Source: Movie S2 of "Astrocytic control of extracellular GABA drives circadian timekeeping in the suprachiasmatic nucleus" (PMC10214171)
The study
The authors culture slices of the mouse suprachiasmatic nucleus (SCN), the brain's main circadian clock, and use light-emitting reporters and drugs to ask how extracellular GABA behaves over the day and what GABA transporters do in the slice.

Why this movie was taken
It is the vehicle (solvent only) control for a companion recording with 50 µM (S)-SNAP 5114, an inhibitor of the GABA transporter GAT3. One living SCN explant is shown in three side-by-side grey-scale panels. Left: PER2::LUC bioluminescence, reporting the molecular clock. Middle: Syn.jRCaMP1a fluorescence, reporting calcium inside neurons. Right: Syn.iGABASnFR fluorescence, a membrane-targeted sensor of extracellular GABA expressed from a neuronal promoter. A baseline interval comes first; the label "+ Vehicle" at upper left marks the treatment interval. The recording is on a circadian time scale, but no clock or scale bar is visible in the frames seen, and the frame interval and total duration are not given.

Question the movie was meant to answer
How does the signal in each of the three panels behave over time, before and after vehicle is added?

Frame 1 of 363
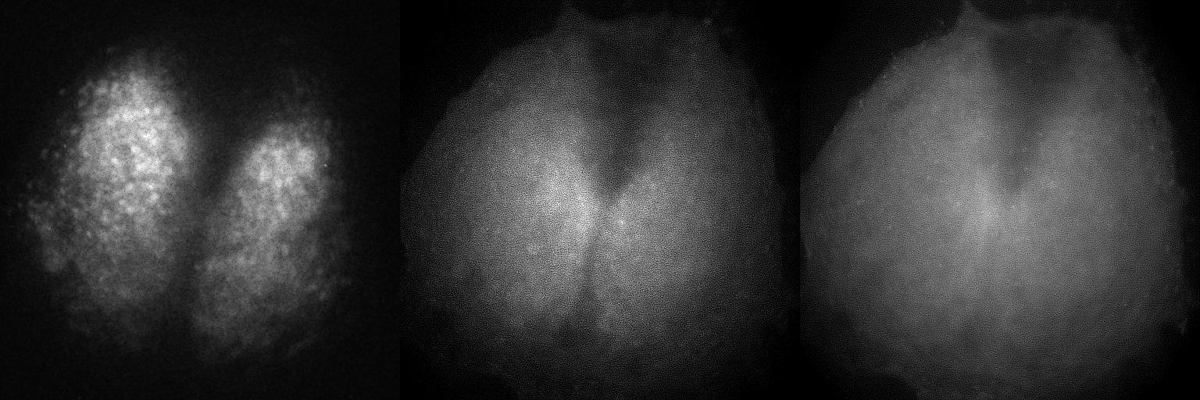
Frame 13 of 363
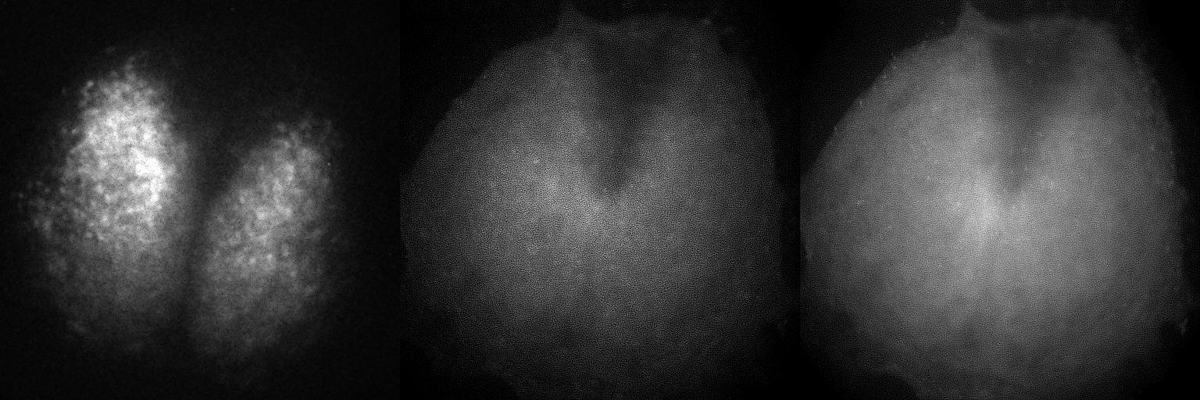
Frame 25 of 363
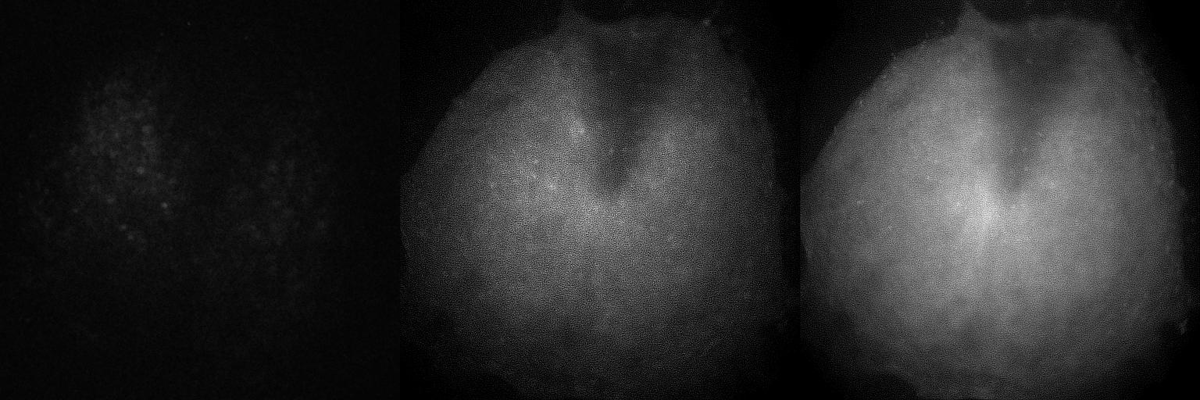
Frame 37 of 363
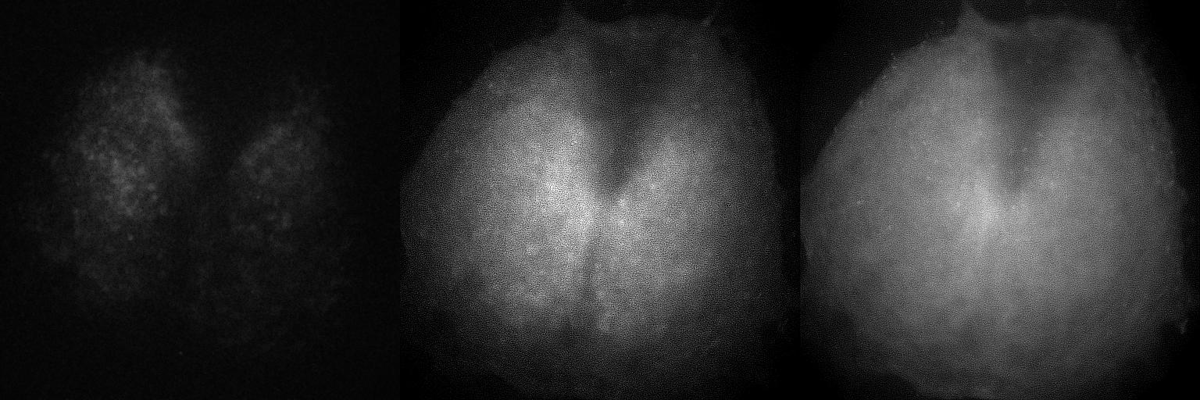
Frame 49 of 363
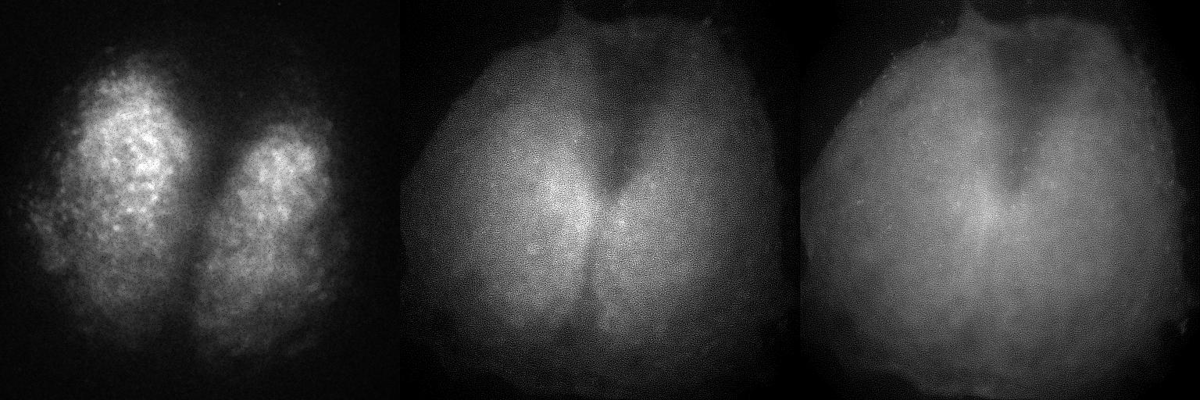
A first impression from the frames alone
Extracellular GABA is high when neuronal calcium is low, with a lag that makes it remain high into calcium recovery. Seen: GABA signal is high around frames 13-25, 63-73, 106-114, 156-166, 207-218, 259, 300-311 and 352-363, when calcium is low or recovering, and lower near 42-49, 94, 145, 187 and 238, near or after calcium's peak. The nuclei are mostly GABAergic, so release following activity alone would predict the opposite. Inference: clearance that rises by day, probably astrocytic, or non-synaptic release at night, could set the level. The movie measures neither, and a daily rhythm in pH or green autofluorescence could add to a GFP-based sensor signal.

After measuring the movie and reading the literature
GABA is high when clock neurons are quiet
In three of three normal slices of the mouse brain's clock, a sensor for the inhibitory chemical GABA brightens each circadian night and dims each day, opposite to nerve-cell calcium in the two slices where calcium was filmed, and this is already the paper's headline result.

What cannot be settled here comes first. These movies contain no GABA-insensitive sensor, no pH sensor and no measurement of uptake, and I found none of the sensor controls in the paper's searched text or supplement. What is seen is sensor brightness; the cause is inferred.

Nearly all SCN neurons release GABA, so GABA outside the cells might be expected to rise with their activity. In this vehicle slice it does the reverse. Calcium swings by 21-22 % and the GABA sensor by 5 %, with a 48-frame, 24 h period. They are correlated at -0.92 before and -0.96 after vehicle. In 6 of 6 scorable cycles the GABA trough follows the calcium peak by 3-4 frames, and in 4 of 4 cycles of the S3 baseline by 2-3. So GABA does remain high into early calcium recovery, through a broad plateau and a lag of 1-2 h. The rhythm survives tests for drift, frame gain and clipping.

The GABA rhythm is present in 3 of 3 wild-type slices, and opposite to calcium in 2 of 2 with a calcium channel. S1, which lacks the calcium sensor, has the same GABA phase, against crosstalk. A CRY-null slice has no coherent rhythm. With GAT3 inhibited, in one slice, GABA falls from 4.3 to 0.7 % in pixels that never clip, while calcium keeps 10 %. A small residue remains.

Some results cut the other way. In the astrocyte-rescued slice the sensor rhythm is almost as large outside the SCN as inside. Part of the swing in S2 is diffuse light. The VIP-null control of a related green sensor shows a small average wave in a GABA-like phase, of unknown size. A pH or autofluorescence contribution is therefore possible, though unlikely to be the main cause, because the wild-type VIP sensor peaks by day and GAT3 block removes most of the GABA swing.

All of this is the source paper's central claim. Its abstract states it, Fig. 1F-I plots it, and Fig. 3K-N and Fig. S6 show this very experiment. The authors conclude that astrocytes clear GABA by day through GAT3, and they also discuss release at night. PMC11731042 repeats the timing in 28 slices, finds the rhythm not reduced when neuronal vesicle release is blocked, and adds night-time astrocytic synthesis.

The observation is confirmed; the interpretation is the published one, well supported but without a dead-sensor control. Nothing substantial is new.

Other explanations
1) pH or autofluorescence rhythm. For: iGABASnFR1 is more pH-dependent than v2; swing only 5 %, partly diffuse; no dead-sensor control. Also, and against my first reading, the VIP-null control of the authors' EGFP-based VIP sensor is not entirely flat: by eye from Fig. 4G, 4 of 6 VIP-null slices keep rhythmicity index about 0.24-0.38, and the normalised average in Fig. 4H is lowest about 2-3 h after the calcium peak and highest on the calcium-low side, resembling the GABA phase. The size is unknown because of normalisation, Fig. 4F looks flat, and the authors call it not coherent. Against: same-class VIP sensor in wild type peaks by day at CT7 (N=7); the 6- to 7-fold fall of the GABA swing under SNAP with calcium persisting; a 1993 HPLC night peak cited in PMC11731042. Main cause about 8 %; minor contributor about 35 %.
2) Calcium-channel crosstalk. Against: S1 has no jRCaMP1a and the same GABA phase; day-minus-night fine texture in green and red is uncorrelated in baseline and vehicle (r -0.08 to 0.09; 0.17 under SNAP). Under 2 %.
3) Drift, focus, lamp, clipping. Against: drift, ratio and clipping tests above. Focus not fully excluded, since sharpness is rhythmic, but that is the inverse of the mean and absent in S1 (R2 0.15), which has the same GABA rhythm. About 2 %.
4) Night-time astrocytic synthesis alone. For: PMC11731042 and Aldh1a1 peak CT13. Against: SNAP's trough-selective effect. About 15 % as sole driver.
5) Rhythmic expression of the synapsin-driven sensor. Not tested; could also give a slow swing. About 4 %.

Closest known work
PMC10214171 (source, opened): same observation and same main interpretation. PMC11731042 (EMBO J 2024, opened): same sensor, 28 slices, GABA peak CT19 against presynaptic calcium CT6, mean 13 h difference; co-detected jRCaMP1a; spatially uniform GABA phase; TeLC does not remove the GABA rhythm; differs by adding night-time astrocytic GABA synthesis. PMC12999171 (opened at passages): sensor pH dependence, no SCN data found in those passages. PMC5376383: seen only as a search result. Left as new: nothing beyond an undiscussed 1-2 h lag already visible in Fig. 1I and implied by the 13 h difference.

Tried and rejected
Rejected as cause: duplicate or blank frames, drift, lamp or frame gain, display clipping in S2 and in S3 under SNAP (my earlier threshold of 215 had missed the plateau near 210), calcium crosstalk. Corrected from the first draft: the VIP-null sensor is not fully silent; S5 is a weak positive, and '4 of 4 movies' was too broad; GABA is reduced, not abolished, by SNAP. Cannot be run here: dead sensor, pH sensor, direct uptake, tetrodotoxin. Same harmonic test finds the clear rhythms (S1, S2, S3 baseline, R2 0.95 or more) and not S4 (R2 0.21).

